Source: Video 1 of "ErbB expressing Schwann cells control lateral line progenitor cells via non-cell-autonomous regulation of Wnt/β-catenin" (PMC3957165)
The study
The authors use mutants, transgenic lines, cell transplants and drugs in zebrafish embryos and larvae to test how ErbB/Neuregulin signalling and Schwann cells act on interneuromast cells, the chain of progenitor cells that links the sensory organs (neuromasts) of the lateral line.

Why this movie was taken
To follow lateral line cell behaviour live when ErbB signalling is blocked. The animal is Tg(sox10:DNerbb4)/Tg(SqET20:gfp)/Tg(clndB:H2B-mcherry). The sox10 promoter drives an RFP-tagged dominant-negative human ErbB4 in neural crest-derived tissue, including Schwann cells; the authors use this line as a Schwann cell-depleted larva. Green: SqET20 EGFP, in interneuromast cells and neuromast mantle cells. Red: probably mainly H2B-mCherry in nuclei (the colour is not explained in the paper). Single panel; anaesthetised fish in agarose, confocal, 40X water objective, 28°C. One frame every 7 min, from 32 to 72 h post fertilization. No scale bar given. Video 2 is the control.

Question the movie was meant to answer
What do the interneuromast cells do over time in larvae lacking Schwann cells along the lateral line?

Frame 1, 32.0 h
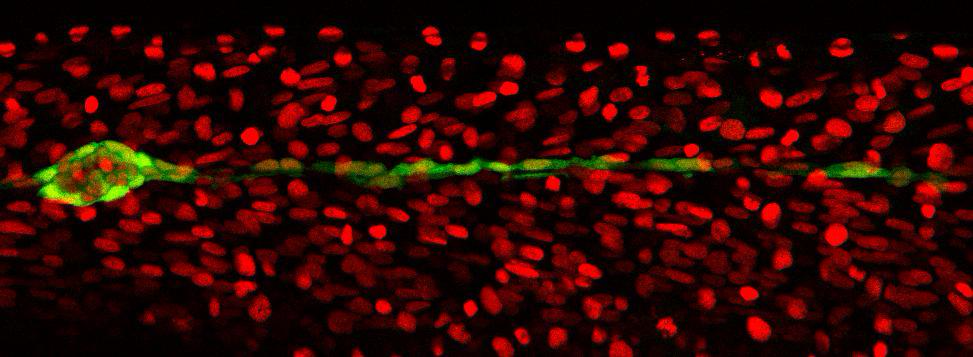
The chain has just been laid down in this stretch of trunk, and its cells still look like a thin progenitor strand rather than organs. In zebrafish the posterior lateral line primordium migrates tailward, depositing neuromasts and, between them, a trail of interneuromast cells. Lateral line axons grow out with the primordium, and Schwann cells follow those axons using axonal Neuregulin and their own ErbB receptors. In normal larvae interneuromast cells stay largely quiescent at first, and some later build intercalary neuromasts. Here dominant-negative ErbB4 in neural crest derivatives should deplete the Schwann cells, testing whether they hold the progenitors back. Neither nerve nor glia can be identified in this frame, so their absence is inferred from the genotype.

The one neuromast in view is already organised: SqET20-positive mantle cells encircle a dimmer centre, where hair cells and support cells normally sit. From it the interneuromast cells extend in a strand mostly one or two cells wide, their H2B-mCherry nuclei stretched along the strand and thin processes bridging or running beside neighbours. GFP is weak in places, so continuity there is uncertain. No rosette or second neuromast has formed between. The surrounding nuclei probably belong to skin and underlying tissue.

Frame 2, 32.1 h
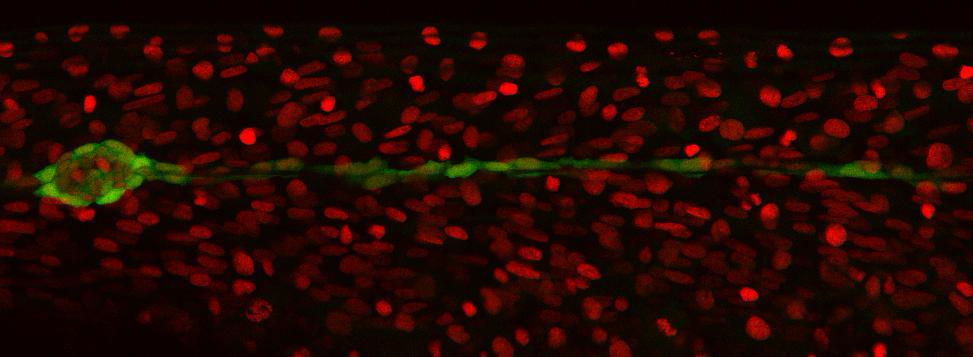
The lateral line did not visibly reorganise in these seven minutes. The neuromast keeps the same ring of SqET20-positive mantle cells around its dimmer centre, and the interneuromast cells remain a thin strand with their nuclei in nearly the same order. I see no division, clustering or new rosette in the chain. GFP and H2B-mCherry both look weaker, including in nuclei outside the lateral line, so this is more likely an imaging change than the progenitors switching off the reporter.

This stillness says little about ErbB signalling yet. Progenitors released from Schwann cell inhibition would probably still need hours to proliferate and gather into an organ, since a cell cycle alone far outlasts this interval. The frame therefore serves as a baseline: loss of glia, if complete here, has not yet produced a visible response in this stretch.

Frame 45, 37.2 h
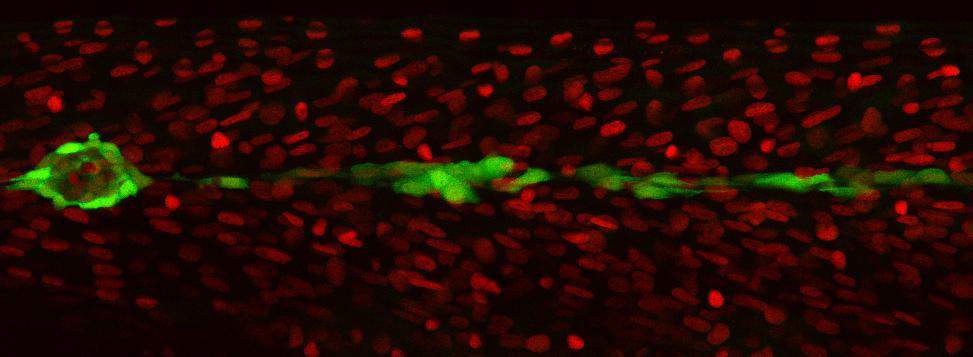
The interneuromast cells have begun to leave their thin-strand state and collect into groups, the first step that could lead to an extra organ. Over the first four hours they slide alongside one another until the middle of the chain is two or three cells deep; then, within the last hour, that group shortens and bulges sideways as its elongated cells become plumper and overlap. Smaller groups form farther along, joined by thin stretches. This is what release from a Schwann cell brake would predict, though glial loss is still inferred from genotype.

The thickening begins by cells drawing together, not by visible division: condensed, separating chromosomes show clearly in neighbouring non-lateral-line cells at about 34.7 and 35.7 h, but in no chain cell. The neuromast also gives up a cell to the chain. An elongated SqET20-positive cell at its tailward tip at 34.2 h moves off tailward and is separate by about 36.5 h, so progenitors can probably be added from the organ's edge. The cluster has no mantle ring or central focus, so it is not yet a neuromast. The existing neuromast, by contrast, keeps its ring and shows a clearer small dark centre, probably from continuing maturation.

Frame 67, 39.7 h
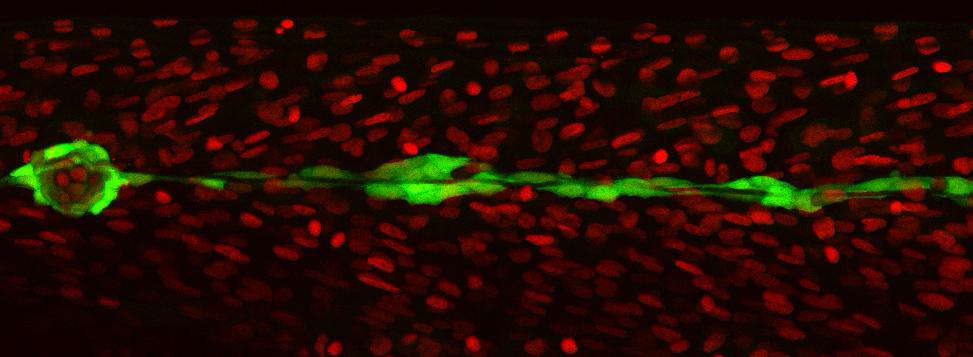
The interneuromast cells are rearranging, and they have begun to divide. The largest group settles from an irregular heap into two tiers of elongated cells along the trunk axis, quickly up to about 38.5 h and slowly after that. A narrow GFP-poor line separates the tiers and can be followed along much of the chain; it could be the unlabelled lateral line nerve with progenitors on either side, or simply a gap between cells. A GFP-poor nucleus sits in a pocket at the tailward end of the upper tier, its identity unclear.

Farther tailward, in the next compact group, a progenitor rounds up at about 39.0 h and by 39.3 h two small round cells lie side by side, then flatten into the strand. Rounding, splitting and respreading within about 20 minutes fit mitosis, so progenitors are leaving the quiet state expected where Schwann cells restrain them. The largest group stays bulky but has no rosette, so clustering alone has not yet started organ formation. Thin GFP-positive processes increasingly bridge the sparse stretch toward the neuromast, so the cell I called isolated now looks connected. In the neuromast, rounded central nuclei stand out more clearly, probably hair cells or their precursors.

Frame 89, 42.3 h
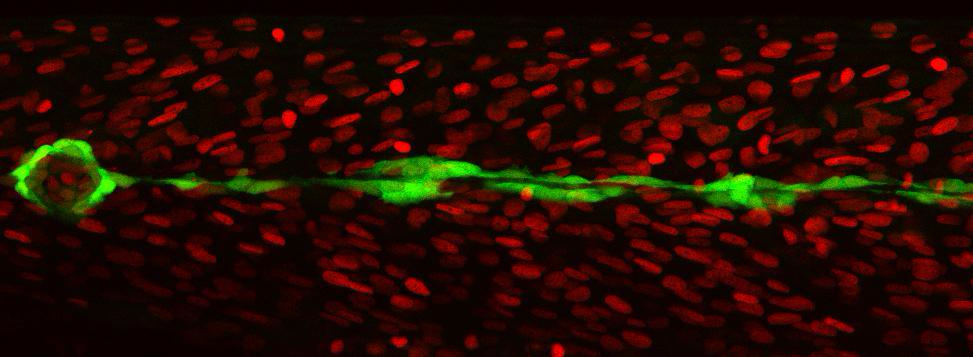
The interneuromast cells are dividing repeatedly while they keep exchanging neighbours. In the largest group's upper tier a progenitor rounds up at 40.8 h and two small round daughters sit side by side at 41.0 h. Just tailward, another lines up its H2B-mCherry chromosomes in a plate at 41.1 h and has two daughters with condensed chromatin by 41.3 h. A third cell on the same stretch rounds up and splits at 41.6–41.7 h. Beyond the second group, a fourth cell splits into two round daughters by 41.3 h. Each pair flattens back into the chain within minutes. Four divisions in about an hour, along one short stretch, show that proliferation now adds cells to the clusters, as expected of progenitors freed from quiescence.

The group's GFP-poor pocket opens and then lies at the tailward end of the lower tier, as progenitors shift around it. Upper-tier cells, including new daughters, form a broad bridge to the next group by about 41.5 h, which thins again by 42.3 h, so contacts are still fluid. Farther tailward, a second group becomes more compact. Neither has a rosette or mantle ring, while the existing neuromast keeps its ring.

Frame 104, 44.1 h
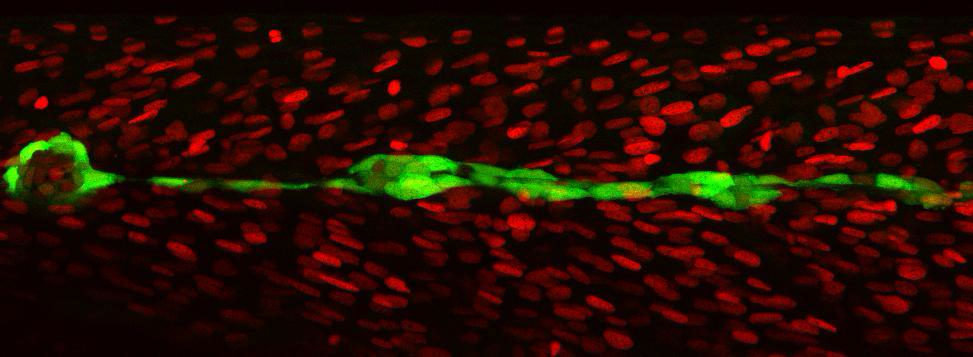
The interneuromast cells are joining their separate groups into one more continuous cord, mostly by changing shape and sliding, with division still adding cells. In the second group, a GFP-bright cell spanning both tiers at 42.3 h shows a condensed H2B-mCherry bar at about 42.6 h, becomes constricted, and gives way to bright profiles in each tier by 42.8–42.9 h, the lower one round. This is probably a division across the strand, placing one daughter in each tier. From about 43.7 h cells on this group's headward side spread along the strand, and by 44.1 h they meet progenitors trailing from the largest group.

The GFP-poor line between tiers is now mostly covered along this bridge, so it may have been a gap that closed, though cells lying over an unlabelled nerve would look similar. The largest group broadens headward, where dimmer cells sit beside brighter ones, but has no rosette. Toward the neuromast the progenitors stay thin and stretched, so the response remains uneven along the chain. The neuromast's weaker lower rim probably reflects a focus shift rather than mantle loss.

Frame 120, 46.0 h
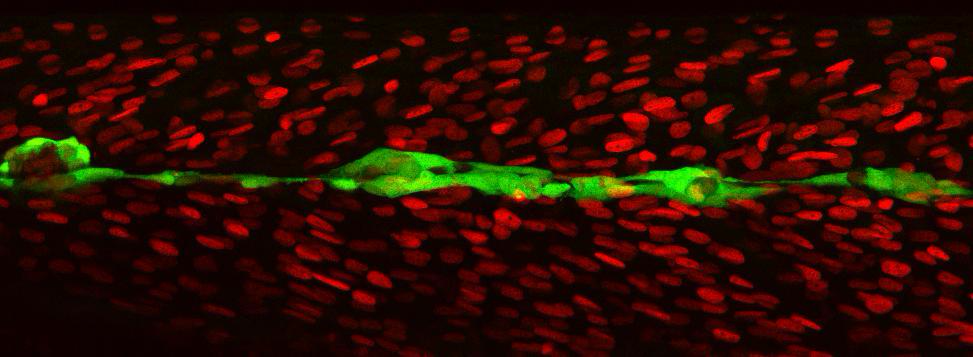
The interneuromast cells keep dividing, and cells of different brightness begin to lie unequally within the groups, although no organ has formed. In the link between the first two groups, a GFP-bright progenitor rounds up at 44.7 h and shows two parallel H2B-mCherry bars at 44.8 h, an anaphase, so division also feeds the bridges. In the second group, a GFP-dim cell spans the strand at 45.0 h and becomes two rounded dim profiles, each with a nucleus, by 45.4 h; this is probably another division. By 46.0 h a rounded dim profile is partly enclosed by GFP-bright neighbours. A dim centre within brighter cells resembles early mantle organisation, yet one enclosed cell is not a rosette.

The largest group also extends headward and keeps dimmer profiles beneath a bright upper edge. Its continuous link to the second group did not last: by 46.0 h the bridge is lumpy and pinched, perhaps because cells there rounded up to divide. The compact H2B-mCherry spot at its lower edge has sat just below the strand for hours, so it is a neighbouring nucleus, not mitotic chromatin. Progenitors nearest the neuromast remain thin. GFP-positive cells now run beneath the neuromast, whose ring looks flattened, perhaps from changed focus or tilt.

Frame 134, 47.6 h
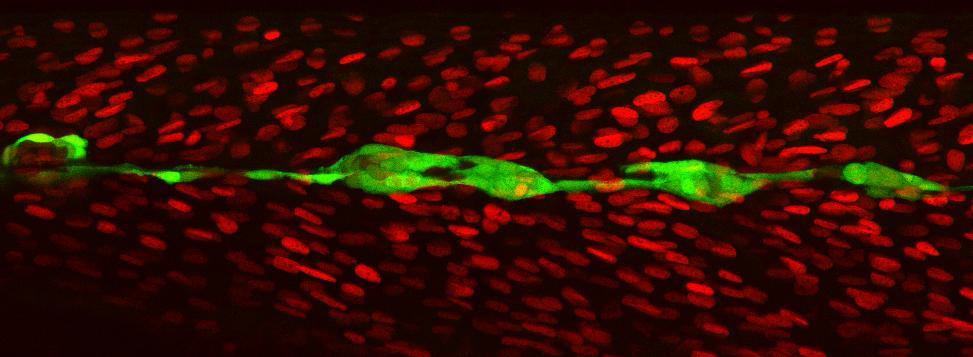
The interneuromast cells are separating into distinct clusters joined by thin bridges, reversing the continuous cord that began to form at 44.1 h. The lumpy link between the first two groups smooths within about 15 minutes, then thins to a slender stretch around one elongated nucleus by about 47 h, while the tailward lobe of the largest group rounds up. Progenitors have probably been drawn into the clusters by stronger mutual adhesion, though tension along the strand could also thin the link. Farther tailward, a third group compacts as its headward connection narrows.

Within the largest group a progenitor divides: it is round at 47.2 h, shows a dividing H2B-mCherry figure at 47.4 h and two separated bars at 47.5 h, then its daughters spread within the lower tier. The clusters therefore grow from inside while they pull apart. In the second group, an upper-tier cell extends headward above the bridge, reopening the GFP-poor gap, and the enclosed dim profile no longer stands out, weakening my comparison with early mantle organisation. No cluster has a clear rosette. The neuromast's lower rim has dimmed, again probably from focus.

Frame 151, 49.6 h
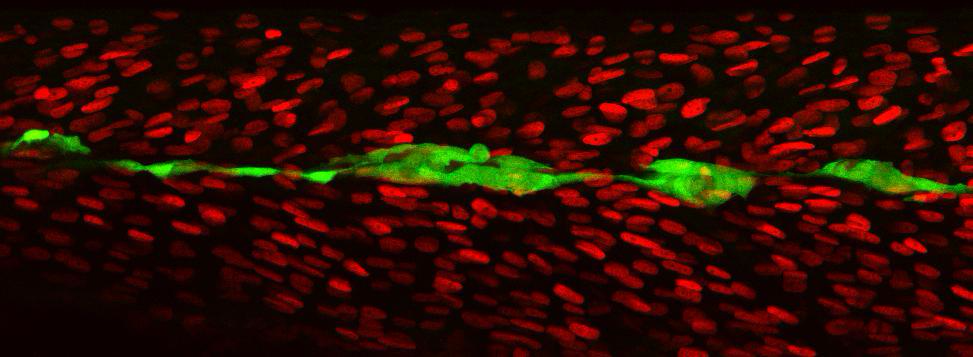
The interneuromast cells keep their separate clusters, but these still reshape rather than mature. In the largest group, a rounded, GFP-dim cell fills the middle by 48.3 h with brighter progenitors wrapped around it, then loses its outline from about 49 h as the group slims and stretches. This resembles the earlier enclosed profile in the second group: again a transient arrangement, not a stable rosette. From about 49 h the group's headward end begins to draw tailward while its tailward end stays nearly in place, leaving a thin trail behind. The second group stays the most compact, with its headward bridge thin, consistent with local adhesion holding its cells together.

Proliferation probably continues in the largest group. Two small round cells sit together at its lower edge at 49.4 h and are gone minutes later, like earlier daughter pairs. At 49.6 h a small round GFP-positive cell abruptly bulges from the upper edge, near a GFP-poor pocket that has closed. Rounding for division is likely, but this frame alone does not exclude extrusion.

The GFP-poor pockets open, shift and shrink, so they look more like gaps between moving cells than a continuous nerve. The neuromast's ring is now barely recognisable, probably still focus or tilt.

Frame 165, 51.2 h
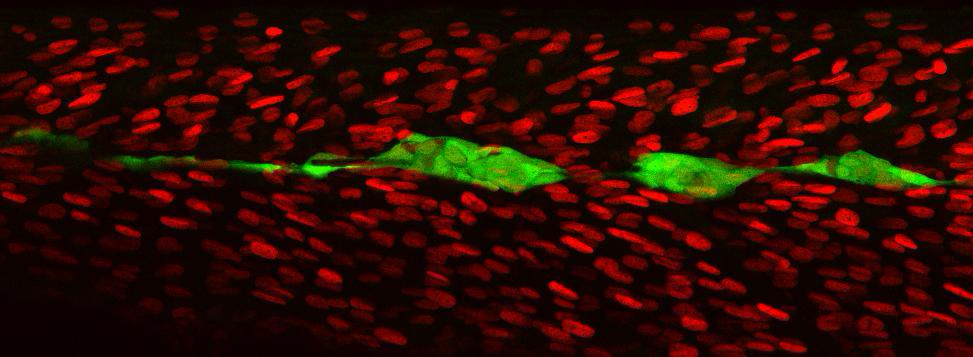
The interneuromast cells are pulling apart into separate clusters, now almost disconnected. The bridge between the first two groups dims and thins until about 50.7 h, then its GFP-bright ends draw back into both groups, leaving at most a faint thread by 51.2 h. Cohesion within each cluster, probably with actomyosin tension, likely draws bridging cells in. A very thin process could persist below detection.

The largest group shortens mainly because its headward end keeps moving tailward while the other end hardly shifts, and its progenitors change from elongated to rounded, closely packed cells. Its GFP-poor pocket had not closed for good: it reopens by 49.8 h, rounds up at 50.7 h and is filled by 51.0 h. The bulging cell gives way at 49.7 h to two small round profiles that then flatten back, so it was rounding to divide rather than dying. Two small round cells at the tailward edge at 50.9–51.0 h, flat by 51.2 h, are probably another pair of daughters.

The third group also compacts. None has a clear rosette. The fading neuromast is probably drifting out of focus.

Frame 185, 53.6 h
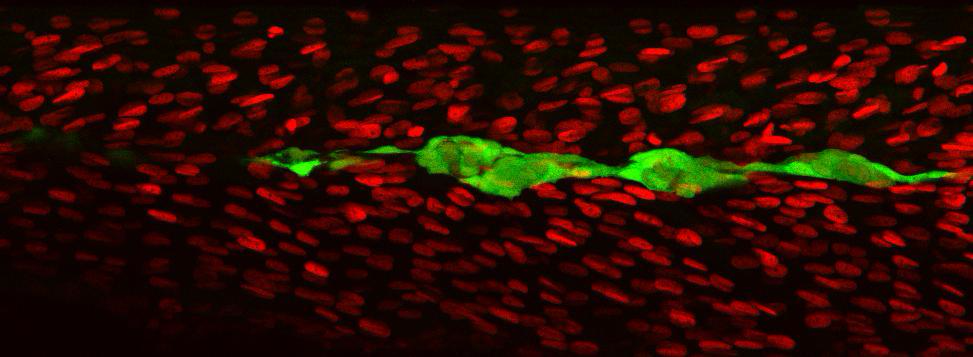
The interneuromast cells reconnect their first two clusters, so the separation at 51.2 h was a reversible loss of contact rather than a lasting division into organs. The largest group's tailward end is forked at 51.6 h, then sends out a fine tip that reaches the second group by about 52.8 h and broadens into a GFP-positive bridge by 53.6 h. This is not only one cell reaching out: the whole group shifts tailward relative to the surrounding tissue, leaving its old headward position thin, while the second group stays put. The group therefore migrates or is drawn along the chain toward its neighbour.

As these cells spread, the group's headward end rounds into a lobe of plump cells, partly set off from its tailward half by a GFP-poor cleft. Dim profiles lie among brighter cells there, but I see no stable rosette. Division continues elsewhere. At the third group's tailward tip a cell rounds up at 51.6 h, is two cells by 51.7 h and flattens soon after. At the second group's tailward end another shows a chromosome plate at 53.3 h and two round daughters at 53.5 h. Progenitors nearest the neuromast fade along with it, probably from focus drift, so their loss cannot be inferred.

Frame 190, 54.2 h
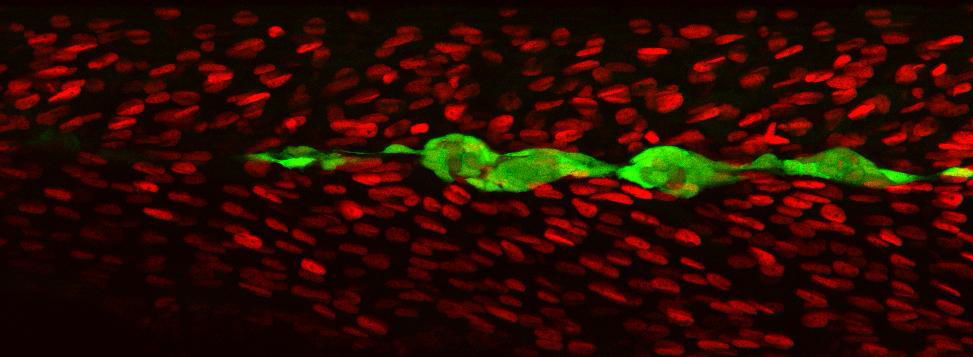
Progenitors of the third group are dividing at and inside its headward end. The third group's headward cell is drawn out along the bridge until 53.7 h. At 53.8 h it has rounded up, with a plate of condensed H2B-mCherry chromosomes; by 53.9 h two small round daughters lie across the strand, and by 54.1 h they flatten back into a restored bridge. Within the group, another nucleus condenses and separates into two bars between 53.9 and 54.2 h. Division during stretching explains how this bridge briefly breaks and reforms, and shows that cells in both the link and the cluster contribute to growth.

Meanwhile the largest group's headward lobe becomes more distinct as a notch deepens between it and the tailward half, whose lower bulge flattens. A GFP-dim column persists inside that lobe and reaches its lower edge, with brighter progenitors on either side. This partition could precede a separate organ, but I see no rosette or mantle ring. The bridge to the second group holds, though narrowly.

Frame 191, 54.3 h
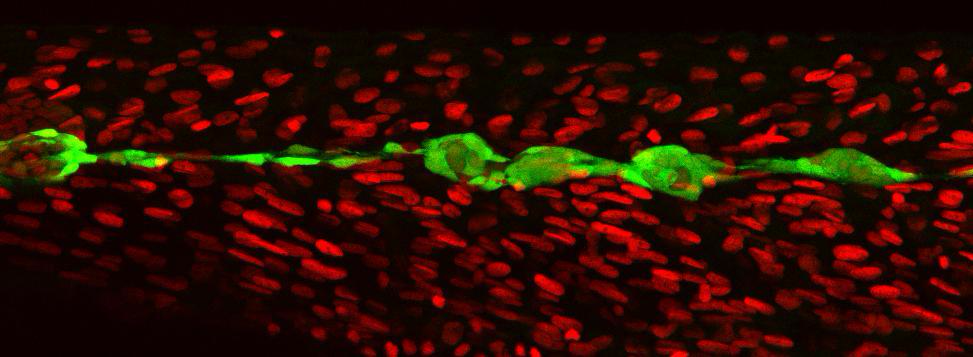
The neuromast and its neighbouring progenitors were there all along. As the tissue returns to focus, SqET20-positive mantle cells again surround rounded central nuclei, and their tailward pole tapers into the interneuromast strand. This confirms that the earlier fading was optical and not a loss of mantle cells. Next to the organ the progenitors remain a chain one or two cells wide, with one GFP-poor gap, while those farther tailward have piled into clusters. The response to presumed glial loss is therefore uneven. Inhibition from the existing neuromast, or simply fewer progenitors locally, might explain this.

In this plane the largest group's headward lobe is a rounded cluster with GFP-dim profiles among brighter cells, almost separate from its tailward half except for small cells along the lower edge. The second group also holds dim profiles beneath a brighter rim. Both could be early organ precursors, but neither shows a definite rosette. With the focus changed, I would not read their new outlines as seven minutes of movement.

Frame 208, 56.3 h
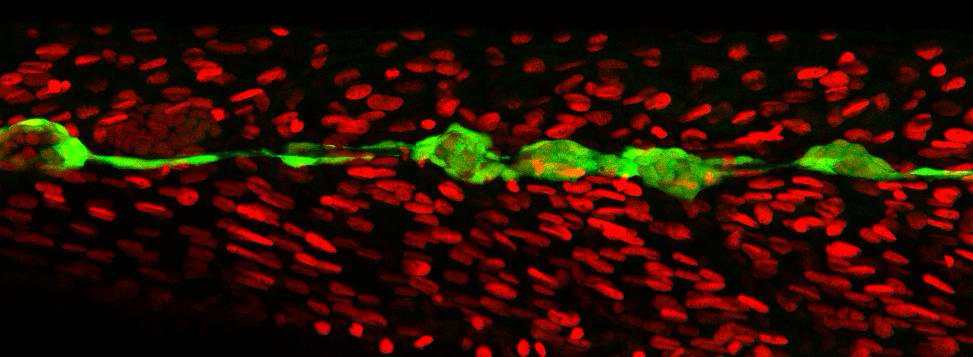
A second population of lateral line progenitors is probably entering this stretch. A SqET20-negative patch of small, tightly packed, dim nuclei, near the neuromast at 54.3 h, moves steadily tailward just above the chain until it has cleared the organ. This directed group migration fits the second primordium, known from other work to follow the first and to deposit secondary neuromasts (PMC4823859), though no marker here confirms it. A similar dim patch passes above the chain in the control larva, so its migration does not seem to depend on the presumed glial loss. Below it, the progenitors next to the neuromast draw out into a smoother, thinner strand.

The interneuromast clusters persist while their links keep changing. The bridge from the largest group's tailward half to the second group narrows by 55.0 h, contains small rounded profiles by 55.6 h, then broadens; the link onward to the third group thins. H2B-mCherry patches grow conspicuous in that tailward half from 55.2 h. They stay in place and are far brighter than the progenitors' own nuclei, matching nuclei outside the lateral line, so neighbouring nuclei overlapping the cluster are more likely than mitosis. The headward lobe stretches, then rounds again without a definite rosette.

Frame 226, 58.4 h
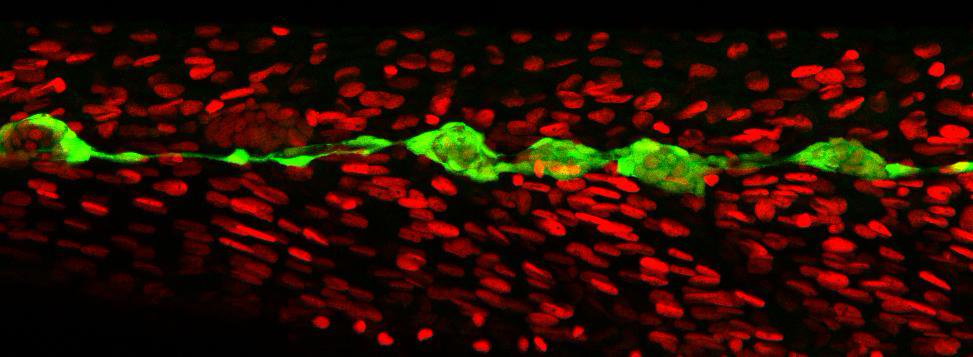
The presumed second primordium keeps migrating tailward as a cohesive group, which strengthens that identification. Its tightly packed, SqET20-negative cells first stretch along the trunk as the front advances, then the rear catches up from about 57.5 h and the group shortens. Beneath it, the interneuromast strand next to the neuromast stops being smooth. One GFP-bright progenitor shifts tailward and contracts into a compact body by 58.0–58.4 h, trailing a fine thread. Contact with the passing group may pull these cells along, or this one may be rounding for division; no daughters are visible yet.

Farther tailward the clusters become more discrete. The largest group's two halves stay joined by a narrow lower link, and the second group's headward bridge narrows. The headward lobe and second group now show several dim rounded profiles inside a brighter GFP rim, suggesting inner and outer cells are sorting out, though a definite rosette is not resolved. The H2B-mCherry patches in the tailward half have lasted over three hours, which argues further against mitosis.

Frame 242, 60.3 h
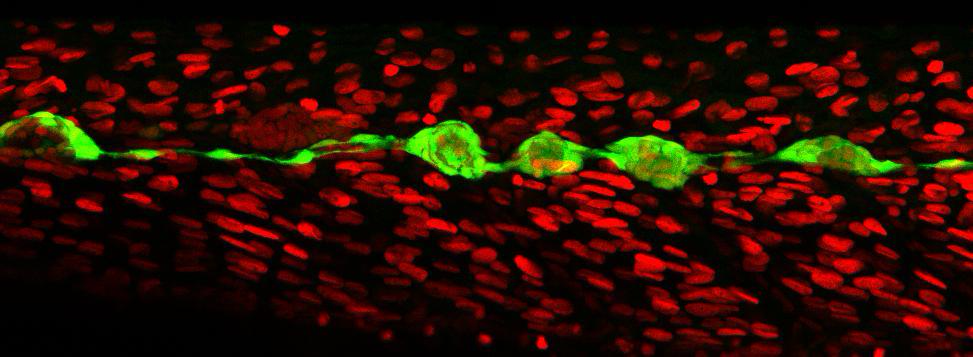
The interneuromast clusters are resolving into four discrete, organ-sized bodies, and the most headward now looks like a nascent neuromast. The largest group's former headward lobe draws in its tailward extension and rounds up by about 59.7 h. By 60.3 h its brighter SqET20-positive cells curve around a dimmer, nucleus-filled centre, the strongest mantle-like pattern so far, though hair cells are not identifiable. Its former tailward half also compacts, leaving only a slim link. Inward packing, probably with apical constriction, could pull cells out of these bridges. Between the second and third groups the lumpy bridge thins to fine threads by 59.0 h and stays that way.

The H2B-mCherry patch persists in that tailward half, now over five hours, so overlapping or unusually bright nuclei fit better than mitosis. The presumed second primordium keeps advancing. The compact progenitor beneath it flattens again by 58.7 h, with no traceable daughters, so division remains unproven.

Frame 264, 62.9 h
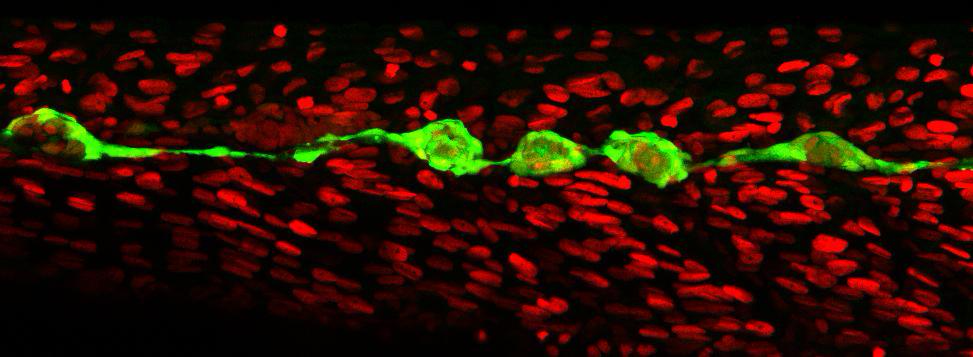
The interneuromast clusters are now maturing in place: their cells sort into a SqET20-bright rim around dimmer, nucleus-filled centres. The first cluster shows a rounded dim centre best at 61.6–62.0 h, and by 62.9 h the second and third have the same mantle-like layout, so several extra neuromasts are probably forming side by side. No hair cells can be identified. In the second cluster, the long-lived H2B-mCherry patch dims by about 62.0 h without changing position, as expected if a neighbouring nucleus overlying the cluster slips partly out of focus. Thin links remain between clusters, and the fourth sends a longer headward arm.

Progenitors beside the original neuromast stay mobile. Two slide together, touch at 61.1 h and separate; by 62.9 h a broad GFP-positive stalk joins the headward one to the neuromast, from either cell or both. The rear of the presumed second primordium has stopped, after slowing from about 60 h. In the control larva a similar patch also comes to rest a short way past the neuromast, above a chain that stays thin, so halting here probably belongs to normal organ deposition and need not reflect the thickened progenitors ahead.

